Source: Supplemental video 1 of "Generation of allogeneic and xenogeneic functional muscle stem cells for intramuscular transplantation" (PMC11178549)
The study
The authors inject mouse pluripotent stem cells into mouse or rat embryos to make chimeras, and ask whether muscle stem cells (satellite cells) and myoblasts can be obtained from them and how these compare with those of ordinary mice. The wider aim is cell therapy for Duchenne muscular dystrophy.

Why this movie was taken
It belongs to a set testing the in vitro function of myotubes from different sources. This one is the non-chimeric reference: myoblasts from Pax7-nGFP mice, which carry a nuclear GFP reporter for Pax7 (a satellite cell gene), were put through a differentiation protocol that produces multinucleated myotubes. No stimulation is mentioned. The movie is a single greyscale panel that looks like transmitted light, with no fluorescence channel, so the reporter is not seen. The long cells are the myotubes; the paper does not identify the other objects in the field. There are 59 frames; no clock or scale bar is printed, and frame interval and scale are not known.

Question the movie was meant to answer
What, if anything, do these myotubes do in culture during the recording, and which of them do it?

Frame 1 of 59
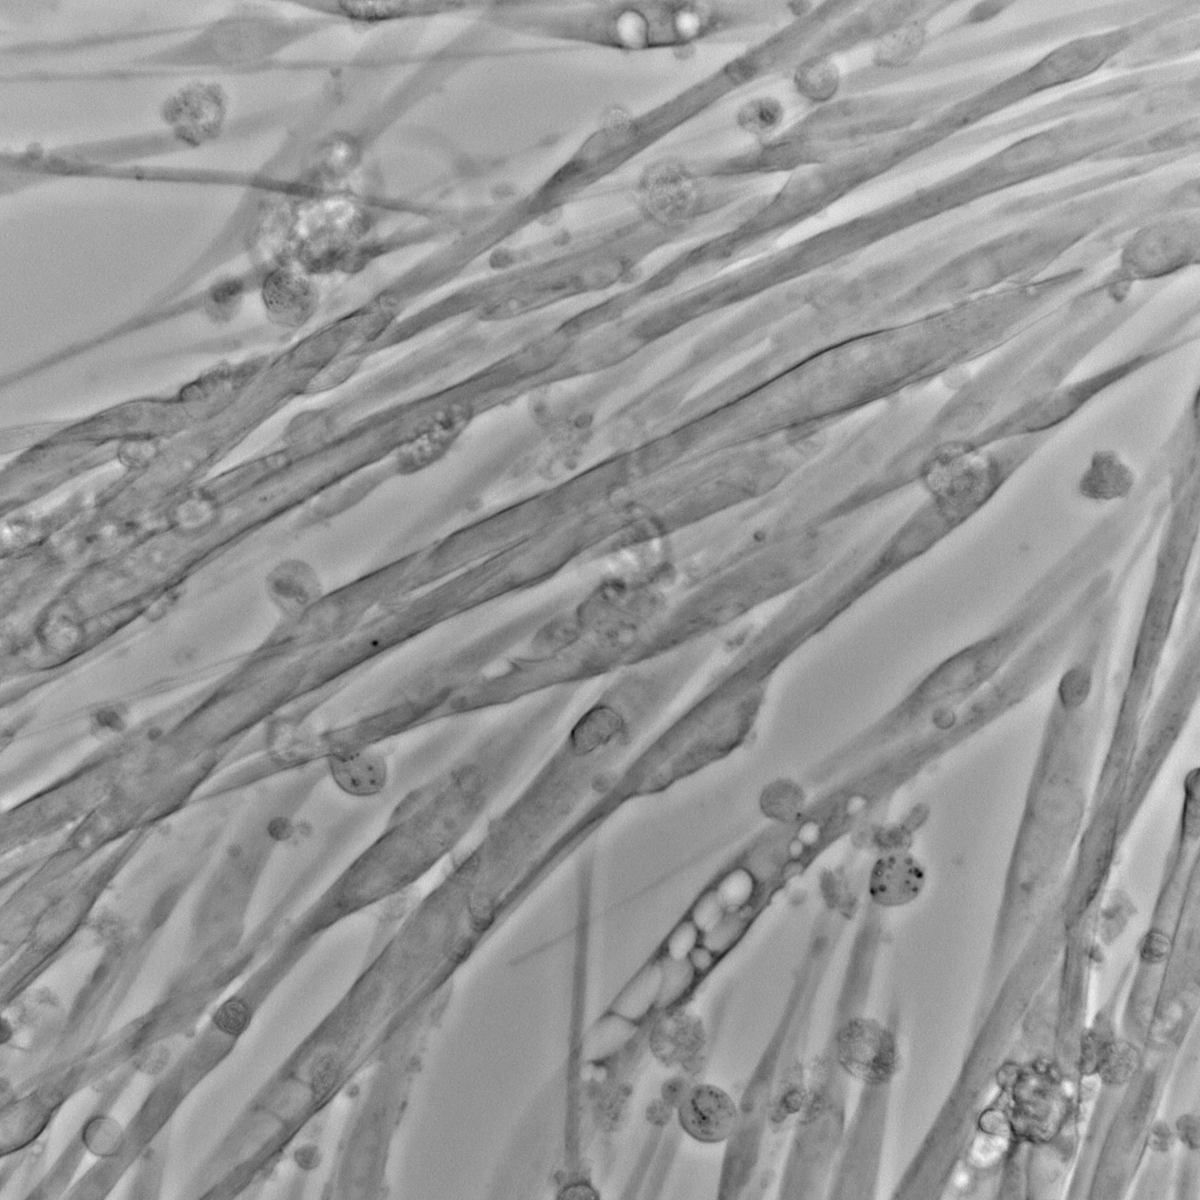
These are skeletal myotubes, syncytia made when Pax7-lineage myoblasts leave the cell cycle, align and fuse. In such cells, actin and myosin assemble into sarcomeres, while the sarcoplasmic reticulum becomes coupled to voltage sensors in the surface membrane. Depolarisation then releases calcium, which frees actin for myosin, and the cell shortens. Cultured myotubes can do this without nerve or stimulus, because they can fire action potentials spontaneously (PMC5095645). The recording asks whether these reference cells do so, and whether they act singly or together. Mature muscle fibres are electrically independent, but in neuron-free rat cultures myotubes often fired in shared bursts, probably through incomplete fusion or branching (PMC5095645), so either separate or shared timing is possible here.

Fusion is well advanced here: long, thick myotubes lie in roughly parallel bundles, some overlapping or branching, with thin spindle-shaped cells, probably unfused myoblasts or slender myotubes, between them. Striations are not resolved, so sarcomere maturity cannot be judged. One myotube is packed with large clear vacuoles, perhaps a sign of stress or degeneration, though it remains attached. The rounded, granular bodies on and between the myotubes are probably dead or detaching cells and debris, common in such cultures; they could serve as passive markers of any pull. A single frame cannot show whether any myotube is contracting or already shortened.

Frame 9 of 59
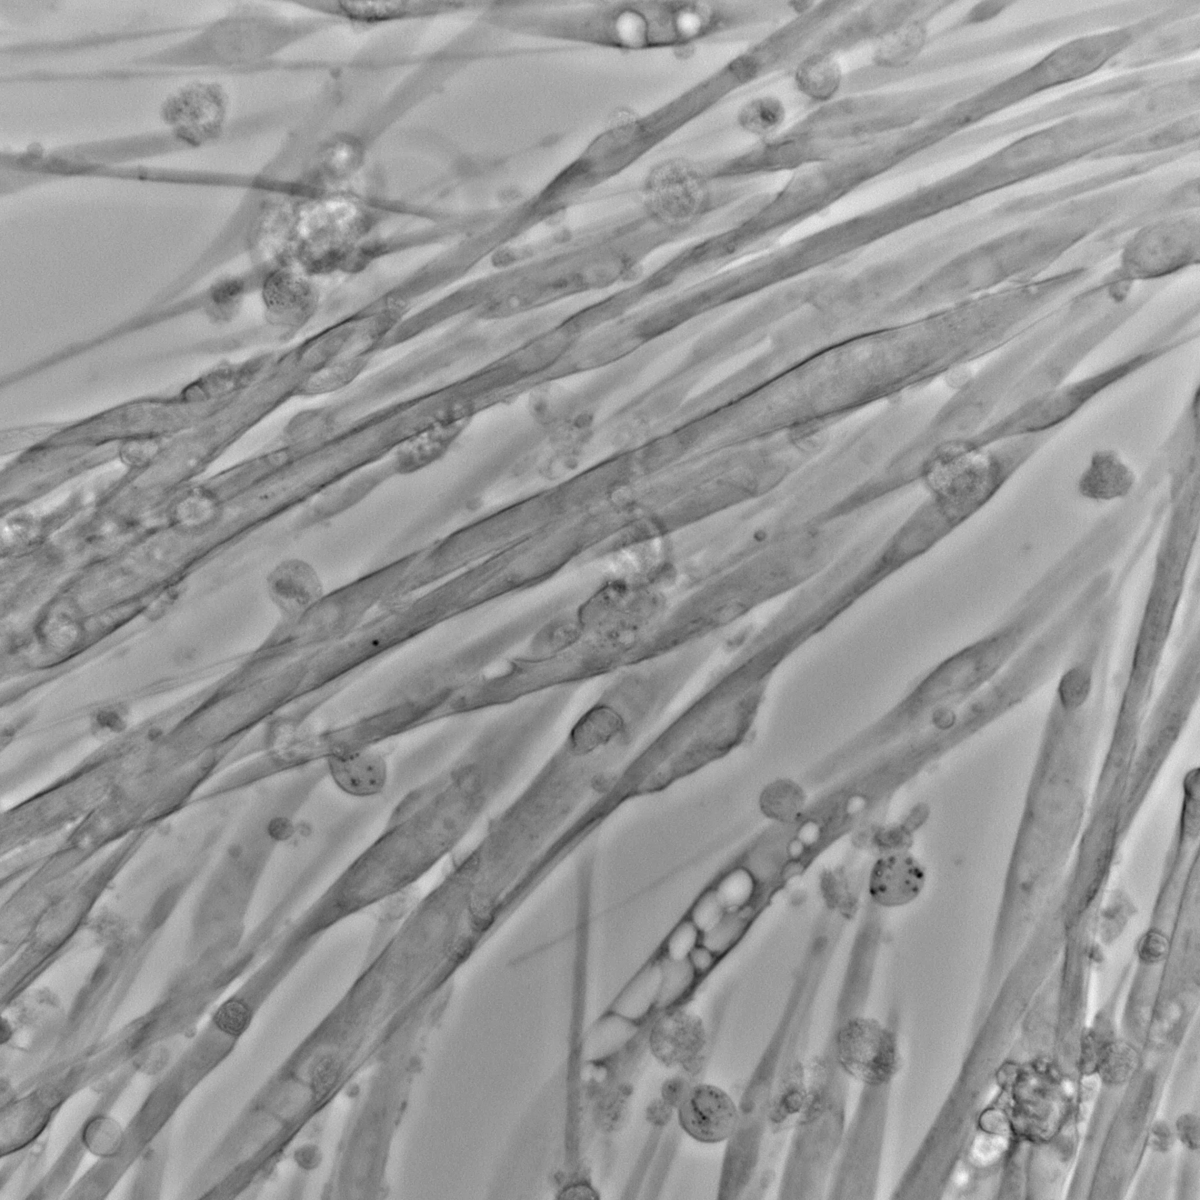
Many of the myotubes are already twitching, and at least two groups pull at different moments. The upper-left strand slides toward its left-hand end in frames 1, 3, 5 and 7 and is back at rest in the frames between. The rounded body lying over this bundle moves farthest, by up to about a twelfth of a myotube width. The steep myotubes beyond the vacuolated cell do the opposite: at frames 2, 4, 6 and 8 the granular cluster on them jumps toward their crossing, and the strand carrying the granular cell slides toward its right-hand end. The central myotubes pull clearly only at frame 3.

By frame 9 all groups lie near rest. Isolated debris holds its place throughout, so stage drift cannot be the cause, and such fast, full returns fit actomyosin shortening and relaxation, not migration or growth. The vacuolated cell and the tip of the round-capped myotube shift very slightly with the steep group, probably towed. If this is spontaneous firing, at least two sources are active, but calcium is not imaged. A cycle this close to the frame rate is undersampled, so the true beat may be faster.

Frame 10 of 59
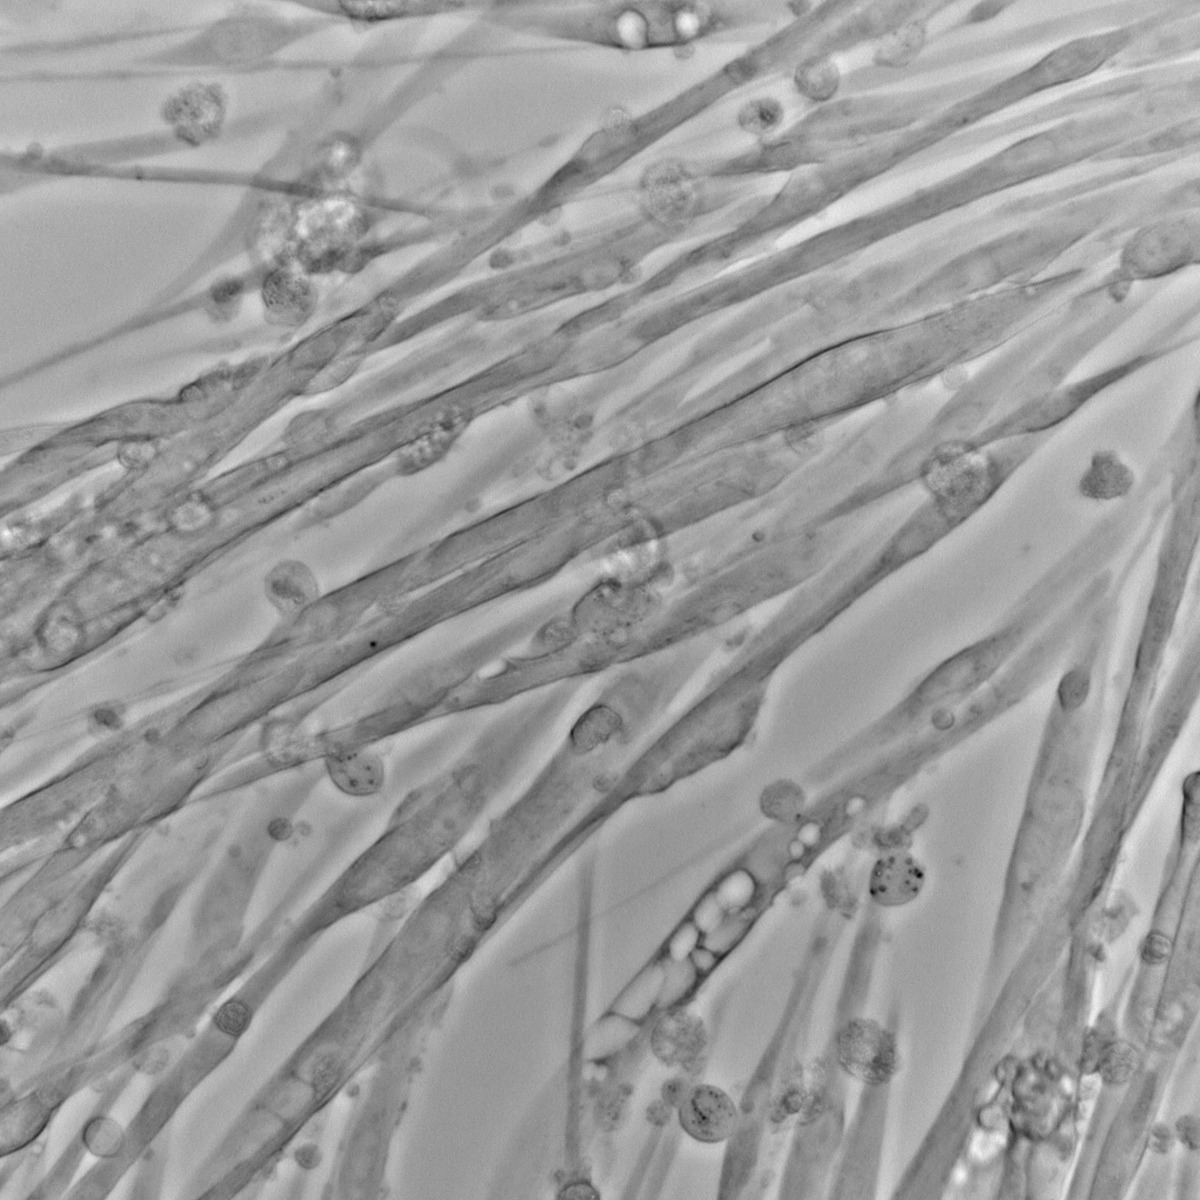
All the main groups of myotubes are now caught pulling in the same frame. The upper strands draw toward their left-hand ends, with the rounded body above them moving about a twelfth of a myotube width. The speck and the rounded body on the central myotubes slide the same way by about half as much, so these cells are clearly active or towed. The granular cell's strand shifts sideways, toward the central myotubes. Beyond the vacuolated cell, the steep crossing bends away from the round-capped myotube and the granular cluster moves toward it and blurs, as if caught in motion.

Loose debris stays fixed, so actomyosin shortening, presumably after calcium release, explains this better than stage drift. The lower part of the vacuolated cell and the tip of the round-capped myotube also shift, by a very small amount, probably towed by their neighbours.

The upper strand and the steep group had alternated in the preceding frames, so pulling together here may be a chance overlap of separate rhythms; one coincidence does not show coupling. No full twitch cycle is visible in this single step.

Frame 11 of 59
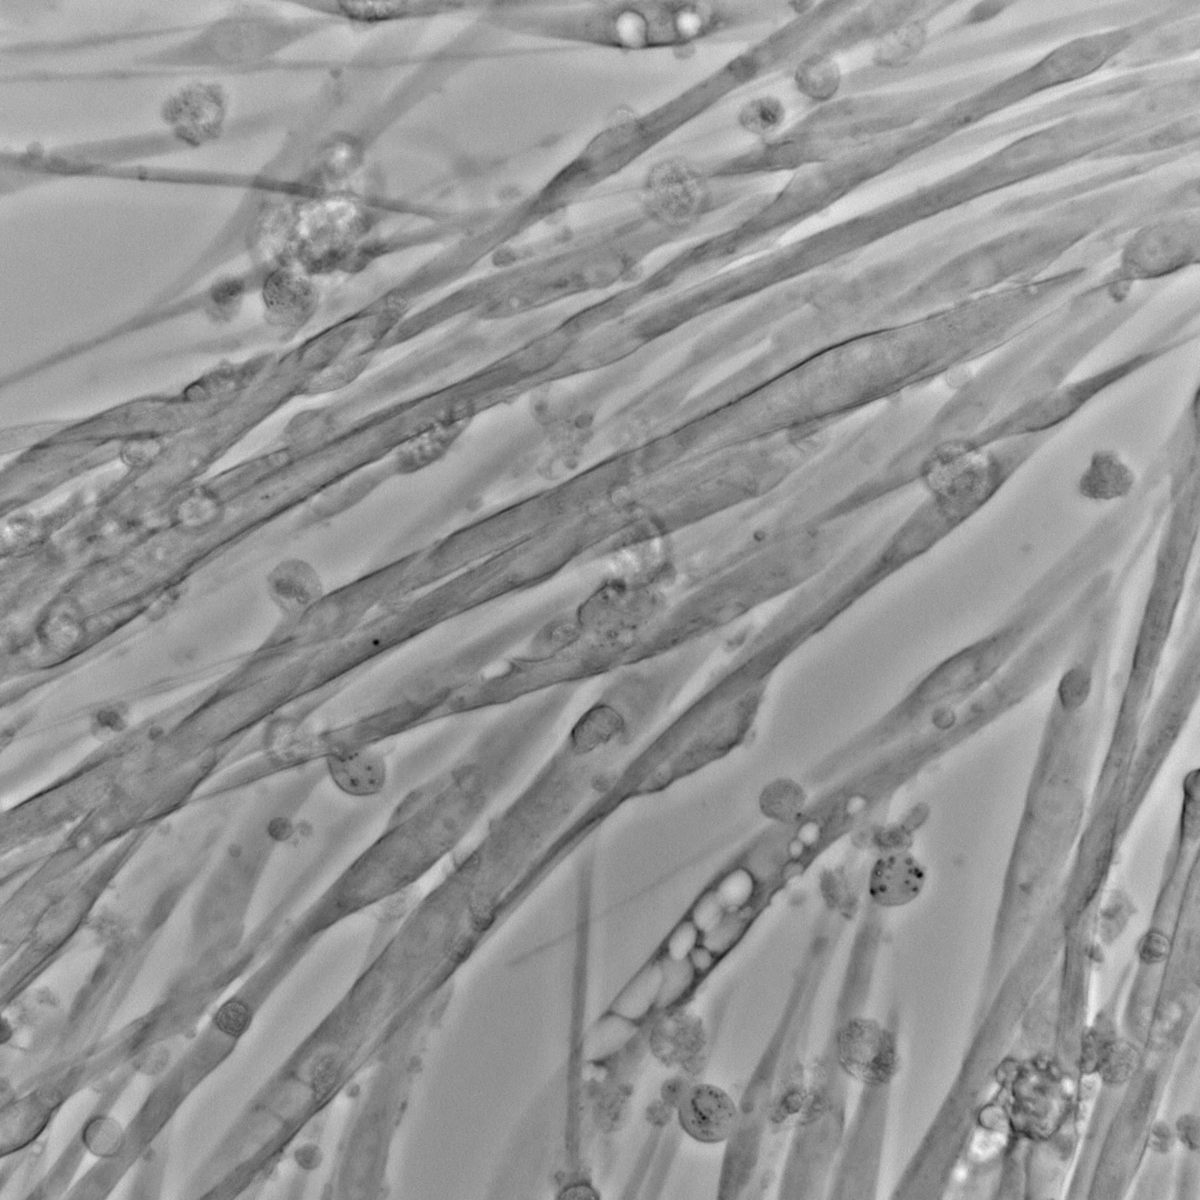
The myotubes release the pull seen at frame 10, nearly everywhere at once. The dark speck and the rounded body on the central myotubes, and the bodies over the upper strands, slide back toward their right-hand ends and come to rest close to where they lay at frame 9. The granular cell returns from its sideways shift, and the steep crossing beyond the vacuolated cell swings back. This rightward movement is therefore elastic recoil after actomyosin relaxes, and not a new pull from the right: the cells return to a position they have held before and do not overshoot it much.

The granular cluster on the steep strands is the exception. It regains its sharp outline but still sits displaced toward the crossing, while the strand through the crossing is nearly at rest. It may be loosely attached and return late, or its part of the strand may relax later.

Loose debris stays fixed. The vacuolated cell and the tip of the round-capped myotube also move back by a very small amount, so they follow the steep group and are not wholly still. Together with the last step this is one complete pull and return, within two frames.

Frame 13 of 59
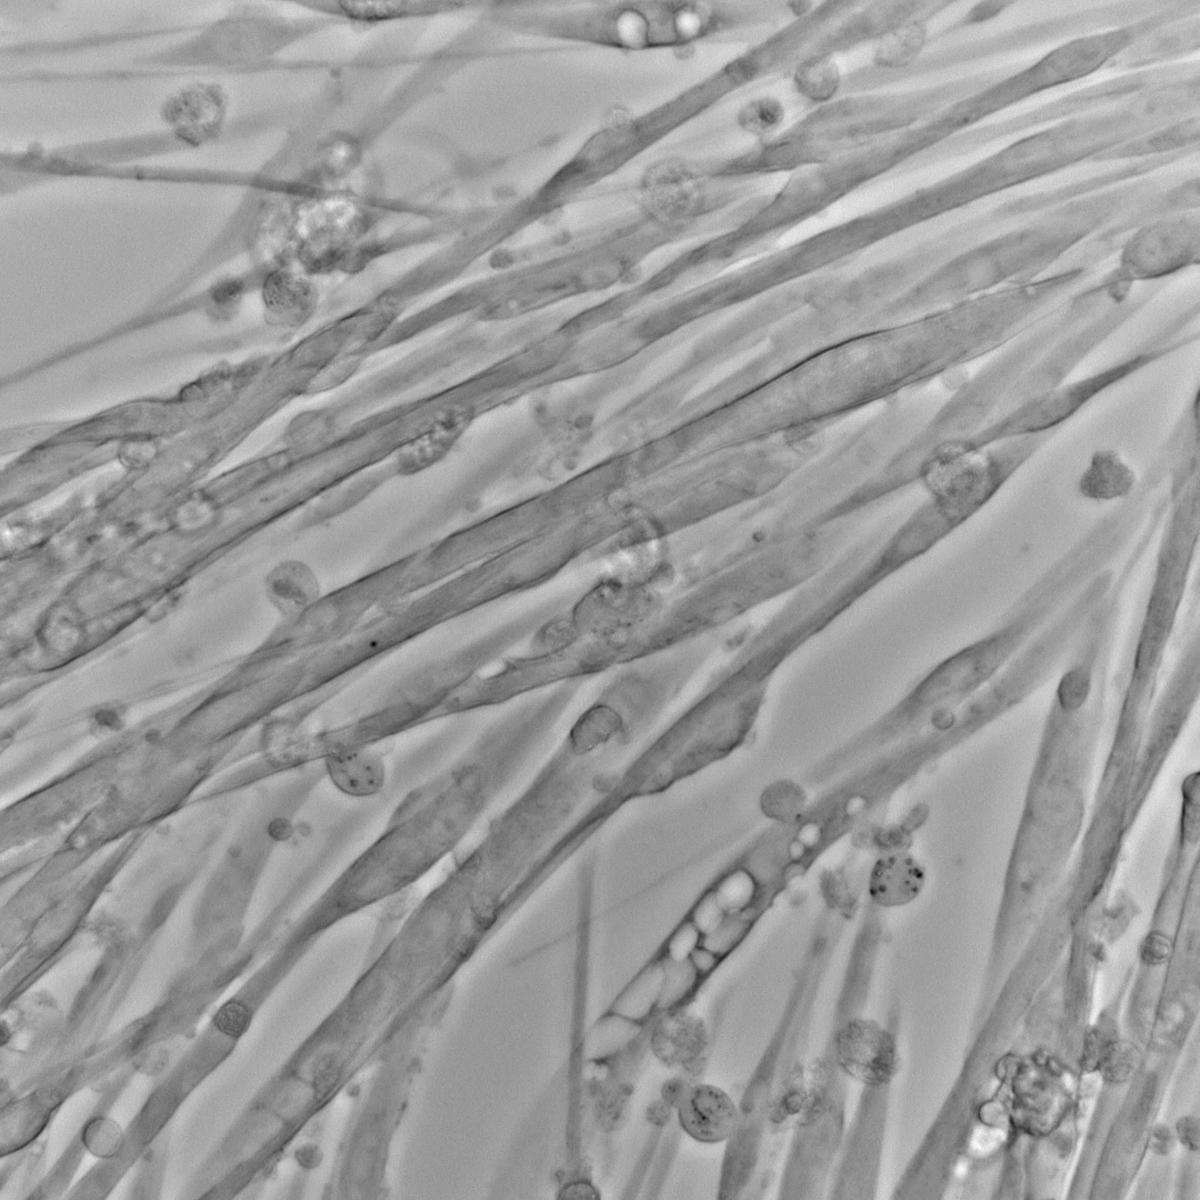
The myotubes complete another cycle: they lie at rest at frame 12, then all the main groups pull at frame 13. Material on the central myotubes and the strand below them moves toward the left-hand ends again, and the body over the upper strands slides the same way by almost as much as at frame 10. The late return of the granular cluster is finished by frame 12, so its lag was temporary.

At frame 13 the steep myotubes pull strongly too. Their crossing bends away from the round-capped myotube, the cluster rises toward the crossing by about an eighth of a myotube width, and the round-capped tip dips slightly the other way. Material on the two sides of the crossing approaches, which is what shortening of a strand between them would produce and what simple towing in one direction would not.

The upper-left strand moves mostly along its axis, so its contracting part probably lies in or beyond that end of the bundle. The same direction of pull in frames 10 and 13, with rest between, strengthens the case for spontaneous contraction and relaxation. The shared timing could reflect electrical coupling, mechanical linkage or chance. Loose debris stays fixed.

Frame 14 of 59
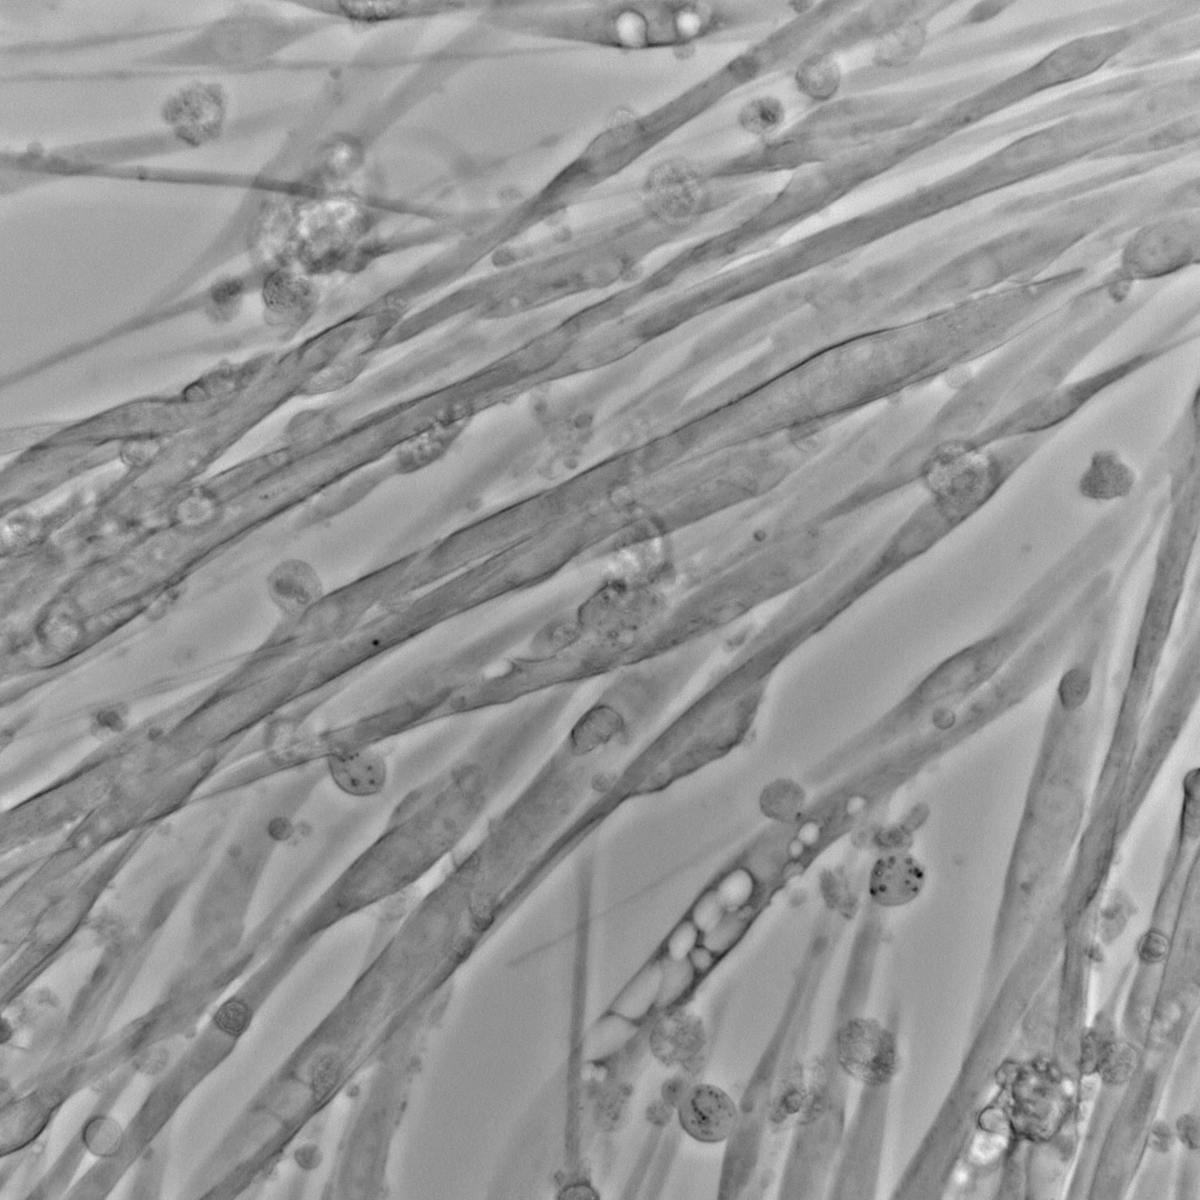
All the myotubes release the pull of frame 13, and the steep strands beyond the vacuolated cell show the largest recoil. Within one frame their crossing swings back toward the round-capped myotube, the slit below it regains its resting shape, and the granular cluster drops away from the crossing and settles almost in its resting place. This rapid change of shape is therefore relaxation of a contraction already under way at frame 13, and not the start of a new one.

The speck and rounded bodies on the central myotubes, the lobed body on the strand below and the body over the upper strands return toward their right-hand ends in the same step. The tip of the round-capped myotube and the vacuolated cell also give back their very small shifts.

The pull and return are complete in two frames, as at frames 10 and 11, and the cells come back to the same positions. Actomyosin relaxation, probably as calcium is pumped back into the sarcoplasmic reticulum, with recoil of the strands on their adhesions, would do this. Two joint cycles make shared timing worth watching, but the earlier separate pulls of the upper strand show that the groups are not always together.

